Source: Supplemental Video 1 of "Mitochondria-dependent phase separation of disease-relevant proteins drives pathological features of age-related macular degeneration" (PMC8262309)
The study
The authors use live imaging of polarized primary pig retinal pigment epithelium (RPE) to ask how human ApoE isoforms and A2E, a lipofuscin bisretinoid, affect cholesterol handling, autophagy and mitochondria.

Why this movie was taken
It is the baseline of a set of eight, with no ApoE isoform expressed (mock-transfected) and no A2E. The other movies add A2E, an mCherry-tagged ApoE isoform, or both. GFP-LC3 (green) labels autophagosomes; spinning-disk confocal microscopy, single panel. Later frames carry a software overlay (Imaris spots and tracks): spheres mark detected spots and lines are their tracks, coloured by time (purple/blue early, red late). The overlay is analysis, not fluorescence. The printed clock runs from 0:00:00 to about 7 min 46 s. It is not stated whether the sequence is replayed when the overlay appears, so check the clock. Scale bar 7 µm.

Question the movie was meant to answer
How many GFP-LC3 autophagosomes are there in untreated RPE cells, and how do they move (track length, speed, displacement)?

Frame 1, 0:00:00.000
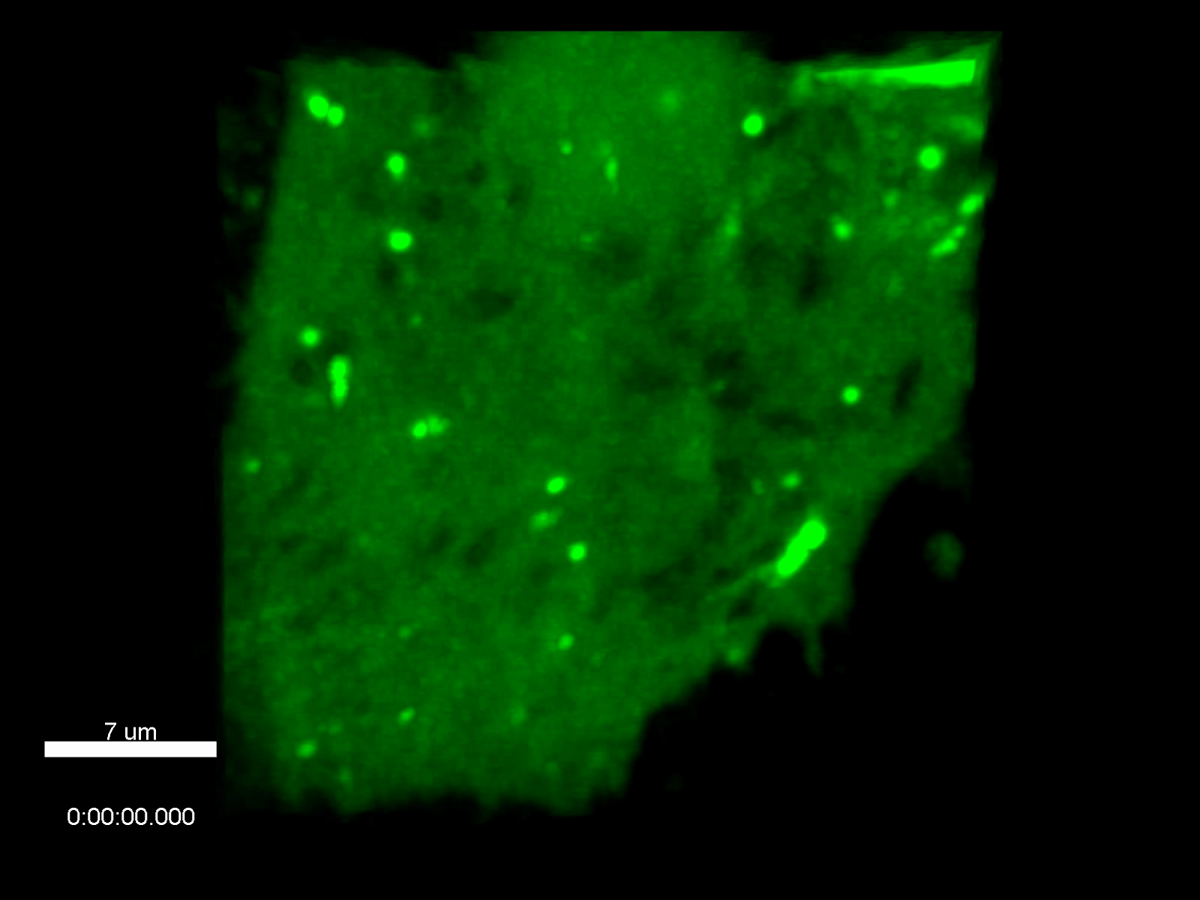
This retinal pigment epithelium (RPE) cell runs basal autophagy, the recycling route that a long-lived, non-dividing cell relies on while it also digests photoreceptor tips shed every day. In autophagy generally, cytosolic LC3 is conjugated to phosphatidylethanolamine on a growing membrane, which closes around cargo as an autophagosome. Dynein and kinesin then carry it along microtubules until it fuses with a lysosome. GFP-LC3 reports both pools: soluble protein as a diffuse haze, membrane-bound protein as puncta. Acid quenches GFP, so puncta mostly represent autophagosomes not yet acidified.

With neither ApoE isoform nor A2E, this cell sets the baseline for autophagosome number and movement. Most of its LC3 appears soluble, filling the cytoplasm, while roughly 25 to 30 distinct puncta, the larger about 1 µm across, lie scattered rather than gathered in one perinuclear cluster. Several sit in touching pairs, which may be tethered, fusing or merely overlapping. The brightest elongated bodies near the cell margin could be clustered autophagosomes or GFP-LC3 aggregates. Dark patches are probably organelles that exclude cytosolic LC3, and the broad, smooth haze at one edge may be the nucleus, which GFP-LC3 can enter. One frame cannot reveal motion or flux.

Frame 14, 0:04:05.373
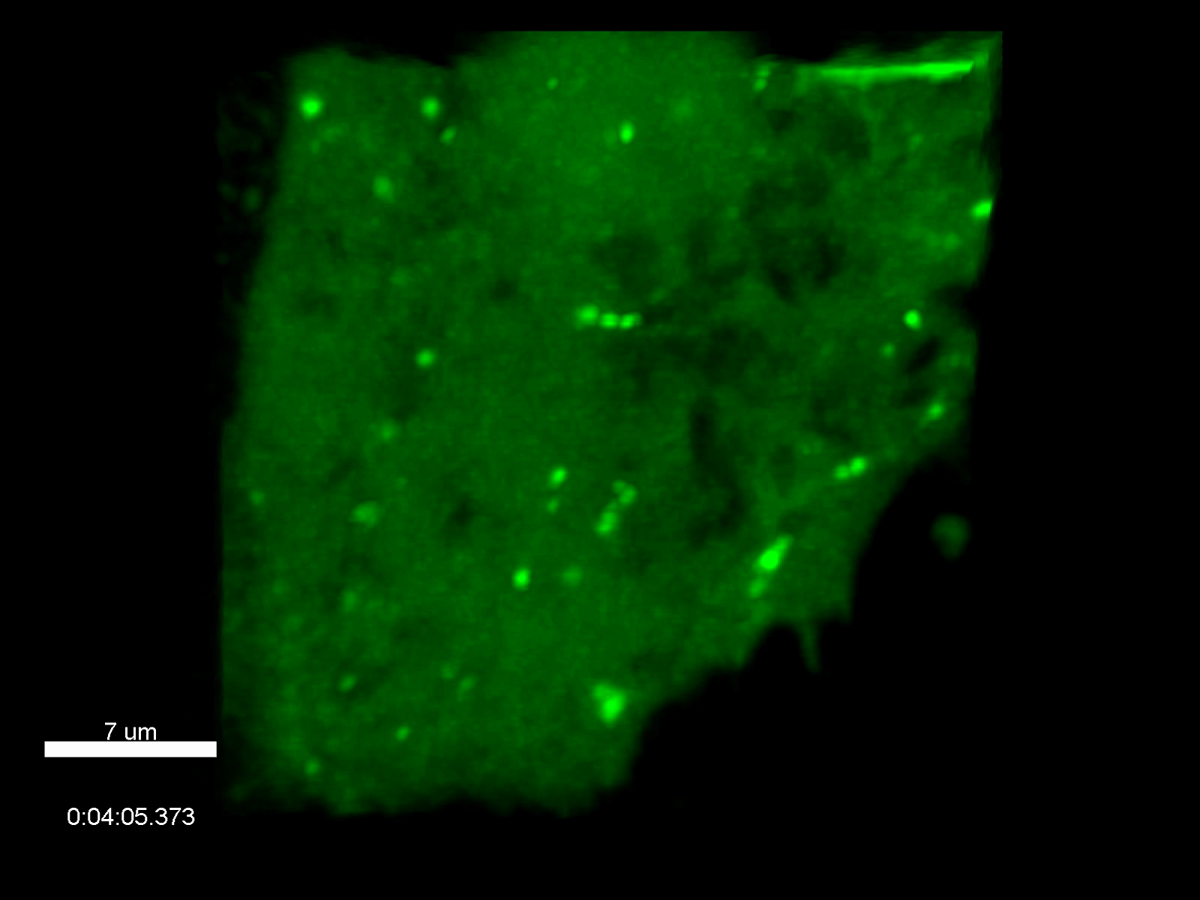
The untreated RPE cell holds roughly 25 to 30 distinct autophagosomes, slipping toward the low twenties by 4:05, while rearranging where they sit. That fits formation nearly balanced by loss, although puncta leaving focus or bleaching would look the same as puncta being acidified.

Movement is mixed. A small punctum in mid-cell stays within about 1 µm for four minutes, probably tethered or paused, while others relocate by several micrometres. At 1:15 a chain of seven or eight regularly spaced beads, over 4 µm long, crosses the lower cytoplasm where nothing comparable lies 19 seconds earlier or later. It is probably one vesicle on a fast motor-driven run, caught at successive focal planes of a z-stack; the lobed body at 2:31 and the row of three beads now could arise the same way. A short-lived tubule, or several vesicles sharing a microtubule, remains possible.

The bright group near the margin compacts, breaks into separate bodies strung along the edge by 1:53, then partly regathers, so it is a loose cluster of autophagosomes rather than a rigid aggregate. Only the bar at the upper edge stays put, and it may be one. A large body appears at the lower margin as the cluster disperses, possibly from it.

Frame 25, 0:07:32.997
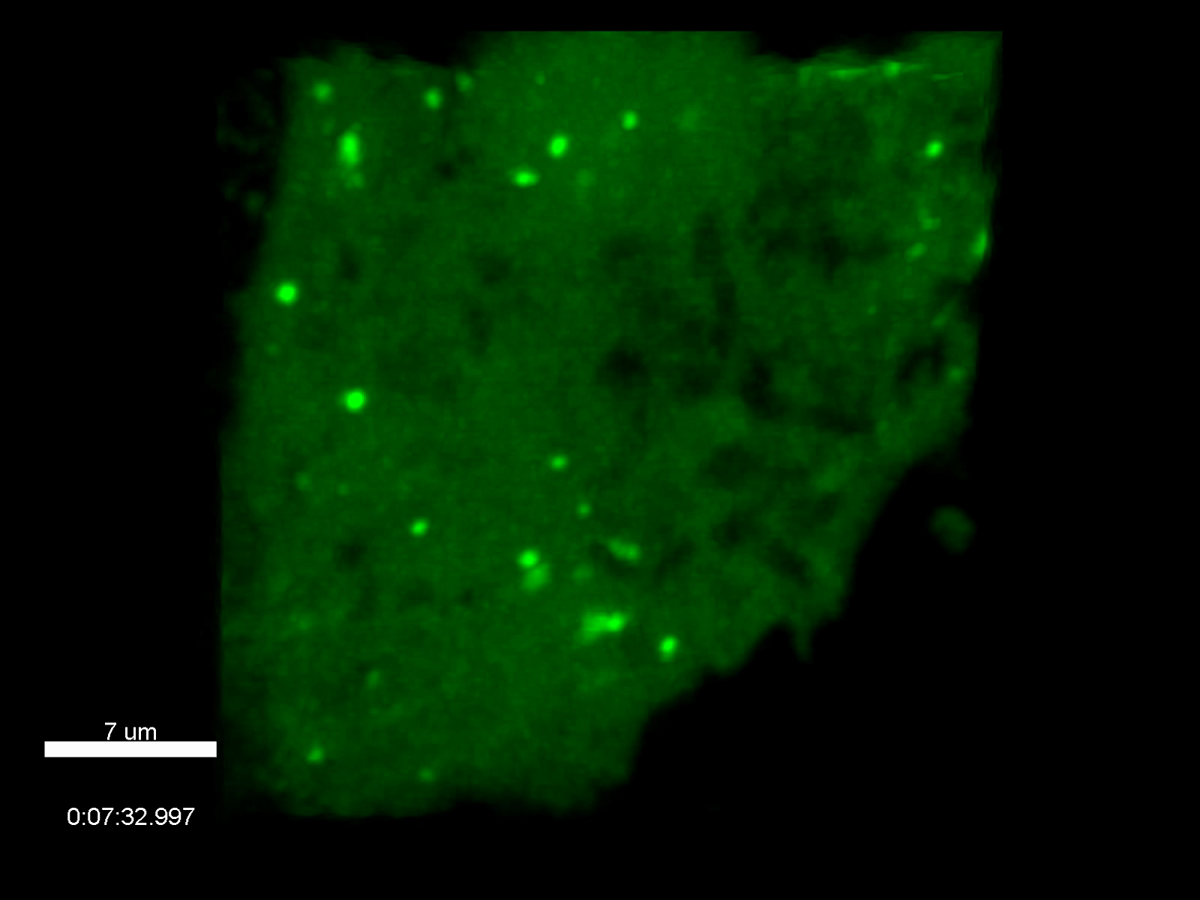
The untreated RPE cell keeps moving its autophagosomes in a stop-and-go way while fewer of them stand out: from the low twenties to about 15, or from 30 to 23 with faint puncta included. The cytoplasmic haze fades steadily too, as bleaching would produce, so the drop need not mean that degradation outpaces formation.

Some vesicles barely shift, including one over the presumed nucleus, so they are probably docked or paused. Another comes in about 2 µm toward that region between 5:39 and 6:17, then parks beside a stationary one. The clearest mover advances about 2 µm between 5:21 and 5:40, then turns back and covers some 6 µm the other way by 6:17. Melanosomes and phagosomes in RPE also move both ways along microtubules, using opposing motors (PMC8930850); this autophagosome probably does the same.

A streak 3-4 µm long near one side at 5:39 is a compact body by 5:58, and a second streak at 6:17 is also brief. These are probably vesicles smeared by fast runs, though short-lived tubules are possible.

The marginal cluster breaks up, leaving that edge nearly free of bright puncta. The bar at the upper edge thins and fragments, weakening the aggregate reading; bleaching, loss of LC3 or a focus change could explain it.

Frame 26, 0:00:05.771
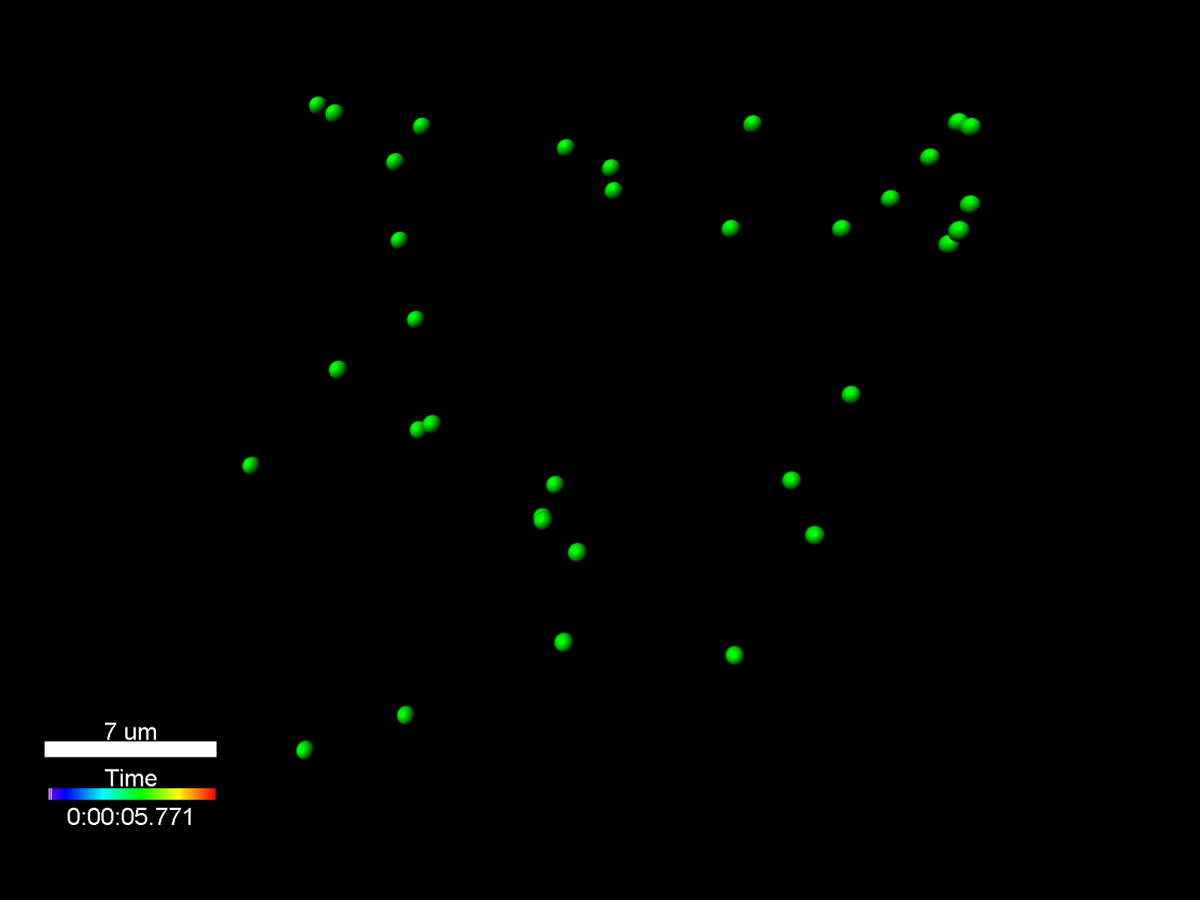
The RPE cell has not changed here: the clock is back at about 6 seconds, so this is the same untreated cell replayed as detected spots, with the LC3 fluorescence hidden. The new arrangement is therefore not a redistribution of autophagosomes after 7:33.

The software marks about 33 or 34 puncta, somewhat more than my 25 to 30, because it accepts several faint ones and splits touching pairs. It also errs the other way: a bright punctum near the side margin has no mark, and the large elongated LC3 body at the lower margin, the brightest in the cytoplasm, gets only one. The count therefore supports a modest basal population spread through the cytoplasm, with about seven spots gathered along one lateral margin, but it weights a faint vesicle and a whole cluster equally. Several pairs touch or nearly coincide, and one almost complete overlap suggests vesicles stacked at different depths, so closeness in this view need not mean tethering or fusion.

No sphere marks the bar at the upper edge, so that possible aggregate does not inflate the count. The spheres are similar in size by design and say nothing about autophagosome size or LC3 content. No motion can be read until tracks build up.

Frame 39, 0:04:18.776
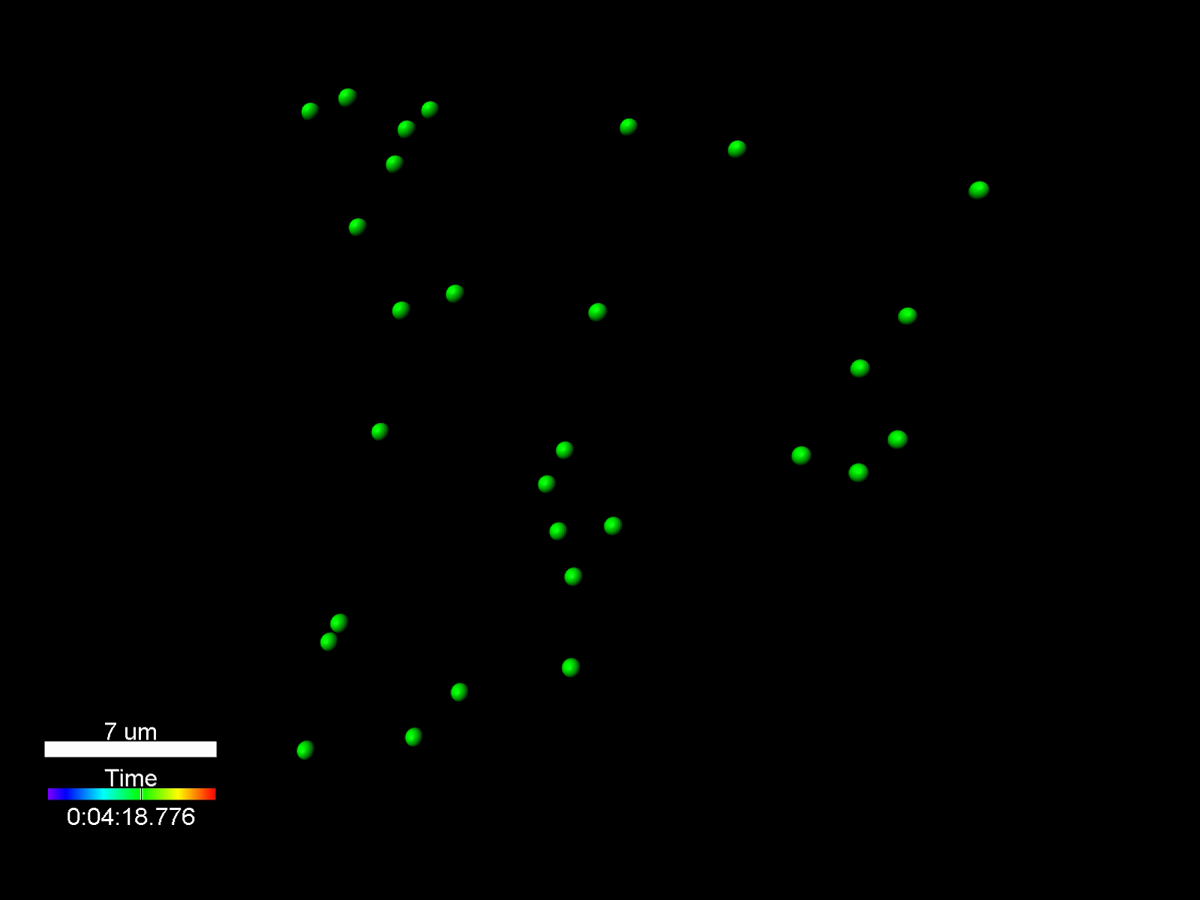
The untreated RPE cell still holds a steady basal pool while redistributing it: the detected autophagosome count fluctuates between about 28 and 37, ending at 29. Vesicles crossing the detection threshold, leaving focus or overlapping could explain much of that variation, so it need not mean rapid formation and degradation.

One autophagosome near the lower corner stays within roughly half a micrometre throughout, probably docked, and a small mid-cell group persists. Elsewhere sites fill and empty within tens of seconds: the middle of the lower edge holds no spots at 1:23, about six around 2:22, three overlapping at 3:00 and only one now, slightly further in. Motor-driven arrivals and departures are plausible, but without tracks identities are uncertain.

The upper lateral cluster falls from about seven spots to one by 3:39, while a few appear in the cytoplasm below it, and some probably moved there. This is not the bright LC3 cluster that broke up in the fluorescence, which lies further down, along the oblique margin. There the spots spread into a string along the edge around 1:43-2:02, as expected if clustered vesicles separate.

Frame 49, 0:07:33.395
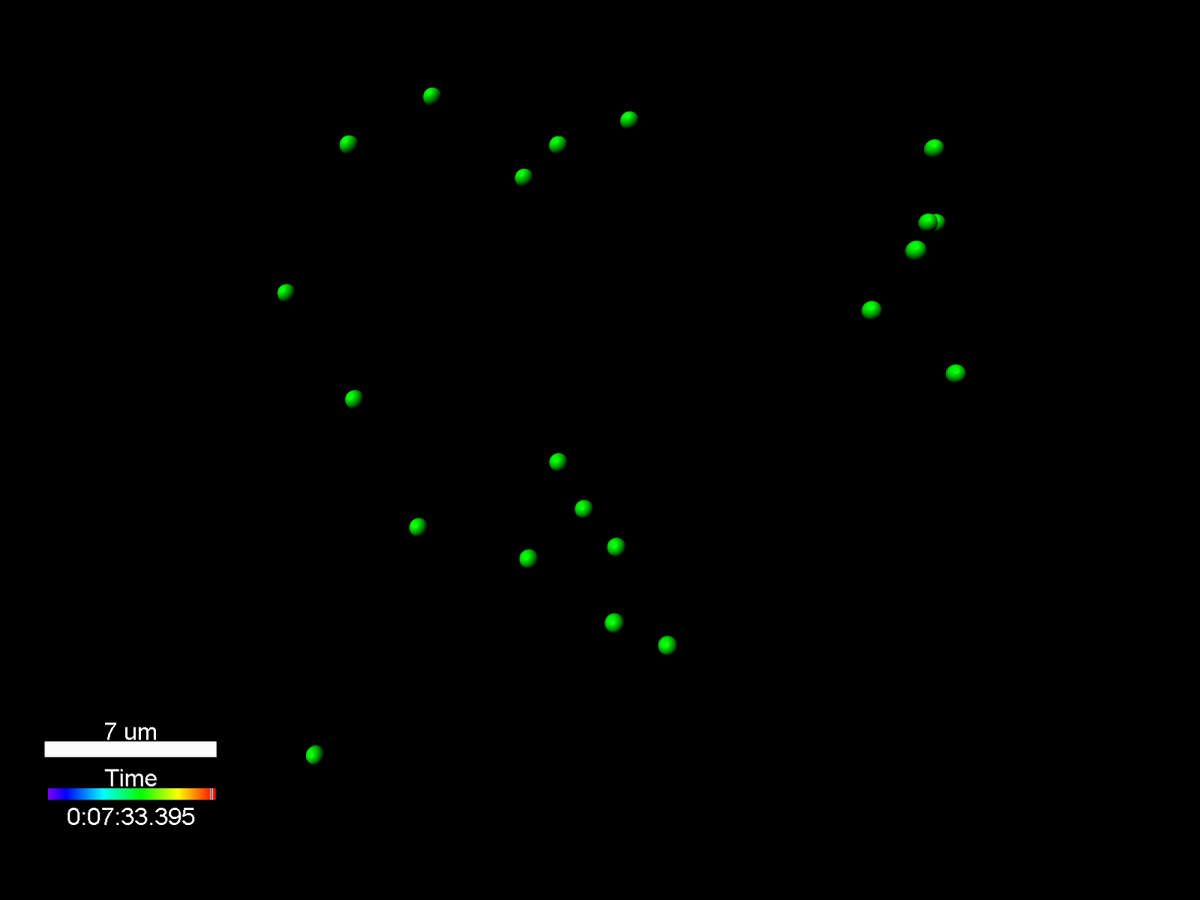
The untreated RPE cell now shows fewer detectable autophagosomes: about 30 fall to 21-26 after about 5:50 and end near 20. Acidification could be outpacing formation, but bleaching, focus drift or overlapping vesicles would also lower the count, and spots alone cannot measure flux. The count can also be inflated: the row of four spots at 5:37 lies where the fluorescence showed one long streak, so a single fast vesicle was probably counted several times.

One autophagosome near the lower margin stays nearly still until about 5:17, then wanders back and forth by 1-1.5 µm and is undetected at 6:54. A spot is back within 2 µm of its last site at 7:14. If it is the same vesicle, it left focus or fell below threshold rather than being quenched after lysosome fusion. Its docked neighbour in the corner remains, and four mid-cell vesicles shift by only about a micrometre over the last minute.

The lateral margin fills again, from two or three spots around 7:00 to six, including an overlapping pair. Motor-driven arrival is plausible, but renewed detection of dim or merged vesicles is possible. Tracks are still not drawn, so speeds remain unmeasured.

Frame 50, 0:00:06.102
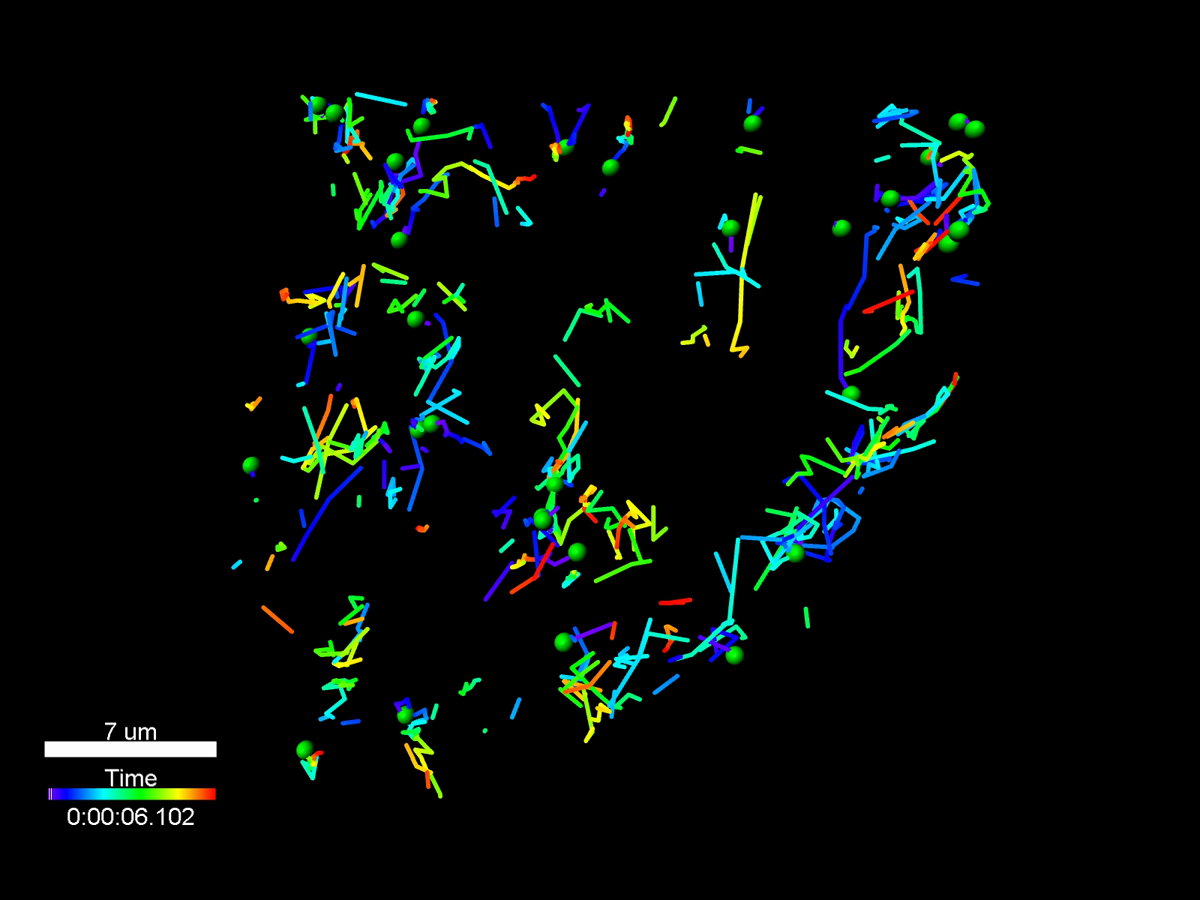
The untreated RPE cell has started no new phase: the clock is back at 6 seconds, and the same recording replays with whole tracks drawn, including movement still to come. They show autophagosomes mostly jittering within about 1-3 µm, so they travel far more than they progress. Tethering, back-and-forth motor pulls or a crowded cytoplasm could all cause this.

A minority run further. One early run covers nearly 7 µm toward the upper lateral cluster, so vesicles enter it as well as perhaps leaving, as I proposed. A later run covers about 6 µm along a nearly straight path. Both fit motors on microtubules. Tracks from different times line the same oblique band toward the lower cell, probably a shared route, and skirt a central area that a large organelle may occupy.

The docked autophagosome near the lower margin leaves only a tiny tangle, supporting tethering. Many tracks are short fragments, so lost or swapped identities probably distort lengths and speeds.

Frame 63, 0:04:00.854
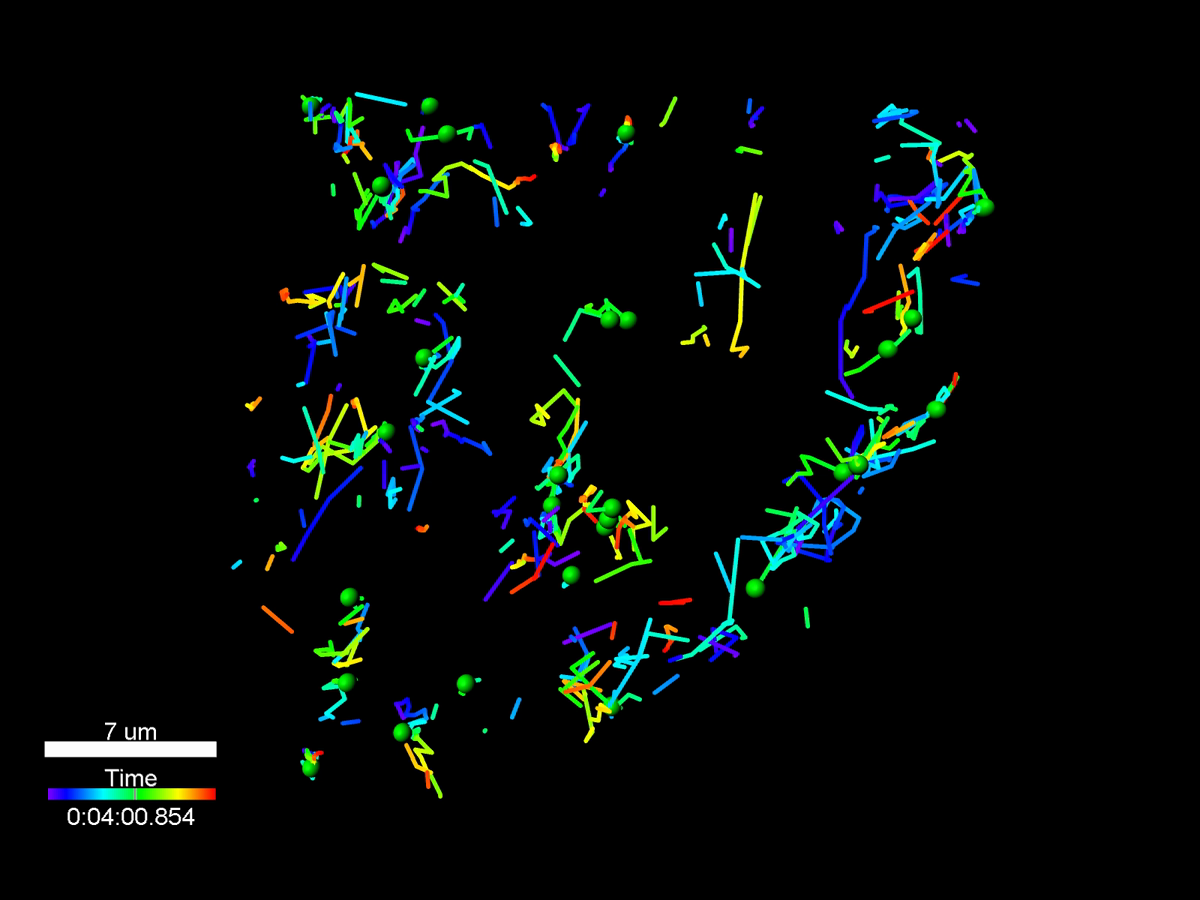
The untreated RPE cell keeps most autophagosomes near where they are and lets a few travel, and the spots can now be timed along their tracks. One vesicle climbs from about 7 µm below the upper lateral cluster to its edge between 0:06 and 1:18, in a visible stop-and-go pattern: it sits still until 0:24, advances about 3 µm by 0:42, creeps about half a micrometre by 1:00, then advances another 3 µm. The average is only about 0.1 µm/s because of the pauses; each advance reaches at least 0.17 µm/s. Bursts of motor transport separated by tethering or by stalls between opposing motors would both give this.

The cluster falls from about seven spots to one, while two now sit just below it on paths leading away, so departure probably contributes. Around 2:48 several vesicles line the oblique band together, supporting a shared route. Spots seem to occupy both ends of one 3.4 µm step there, so that step could be an identity swap.

The corner autophagosome with the tiny tangle is marked throughout the first minutes and stays within about a micrometre, which supports tethering. The total changes little, about 30 to 28.

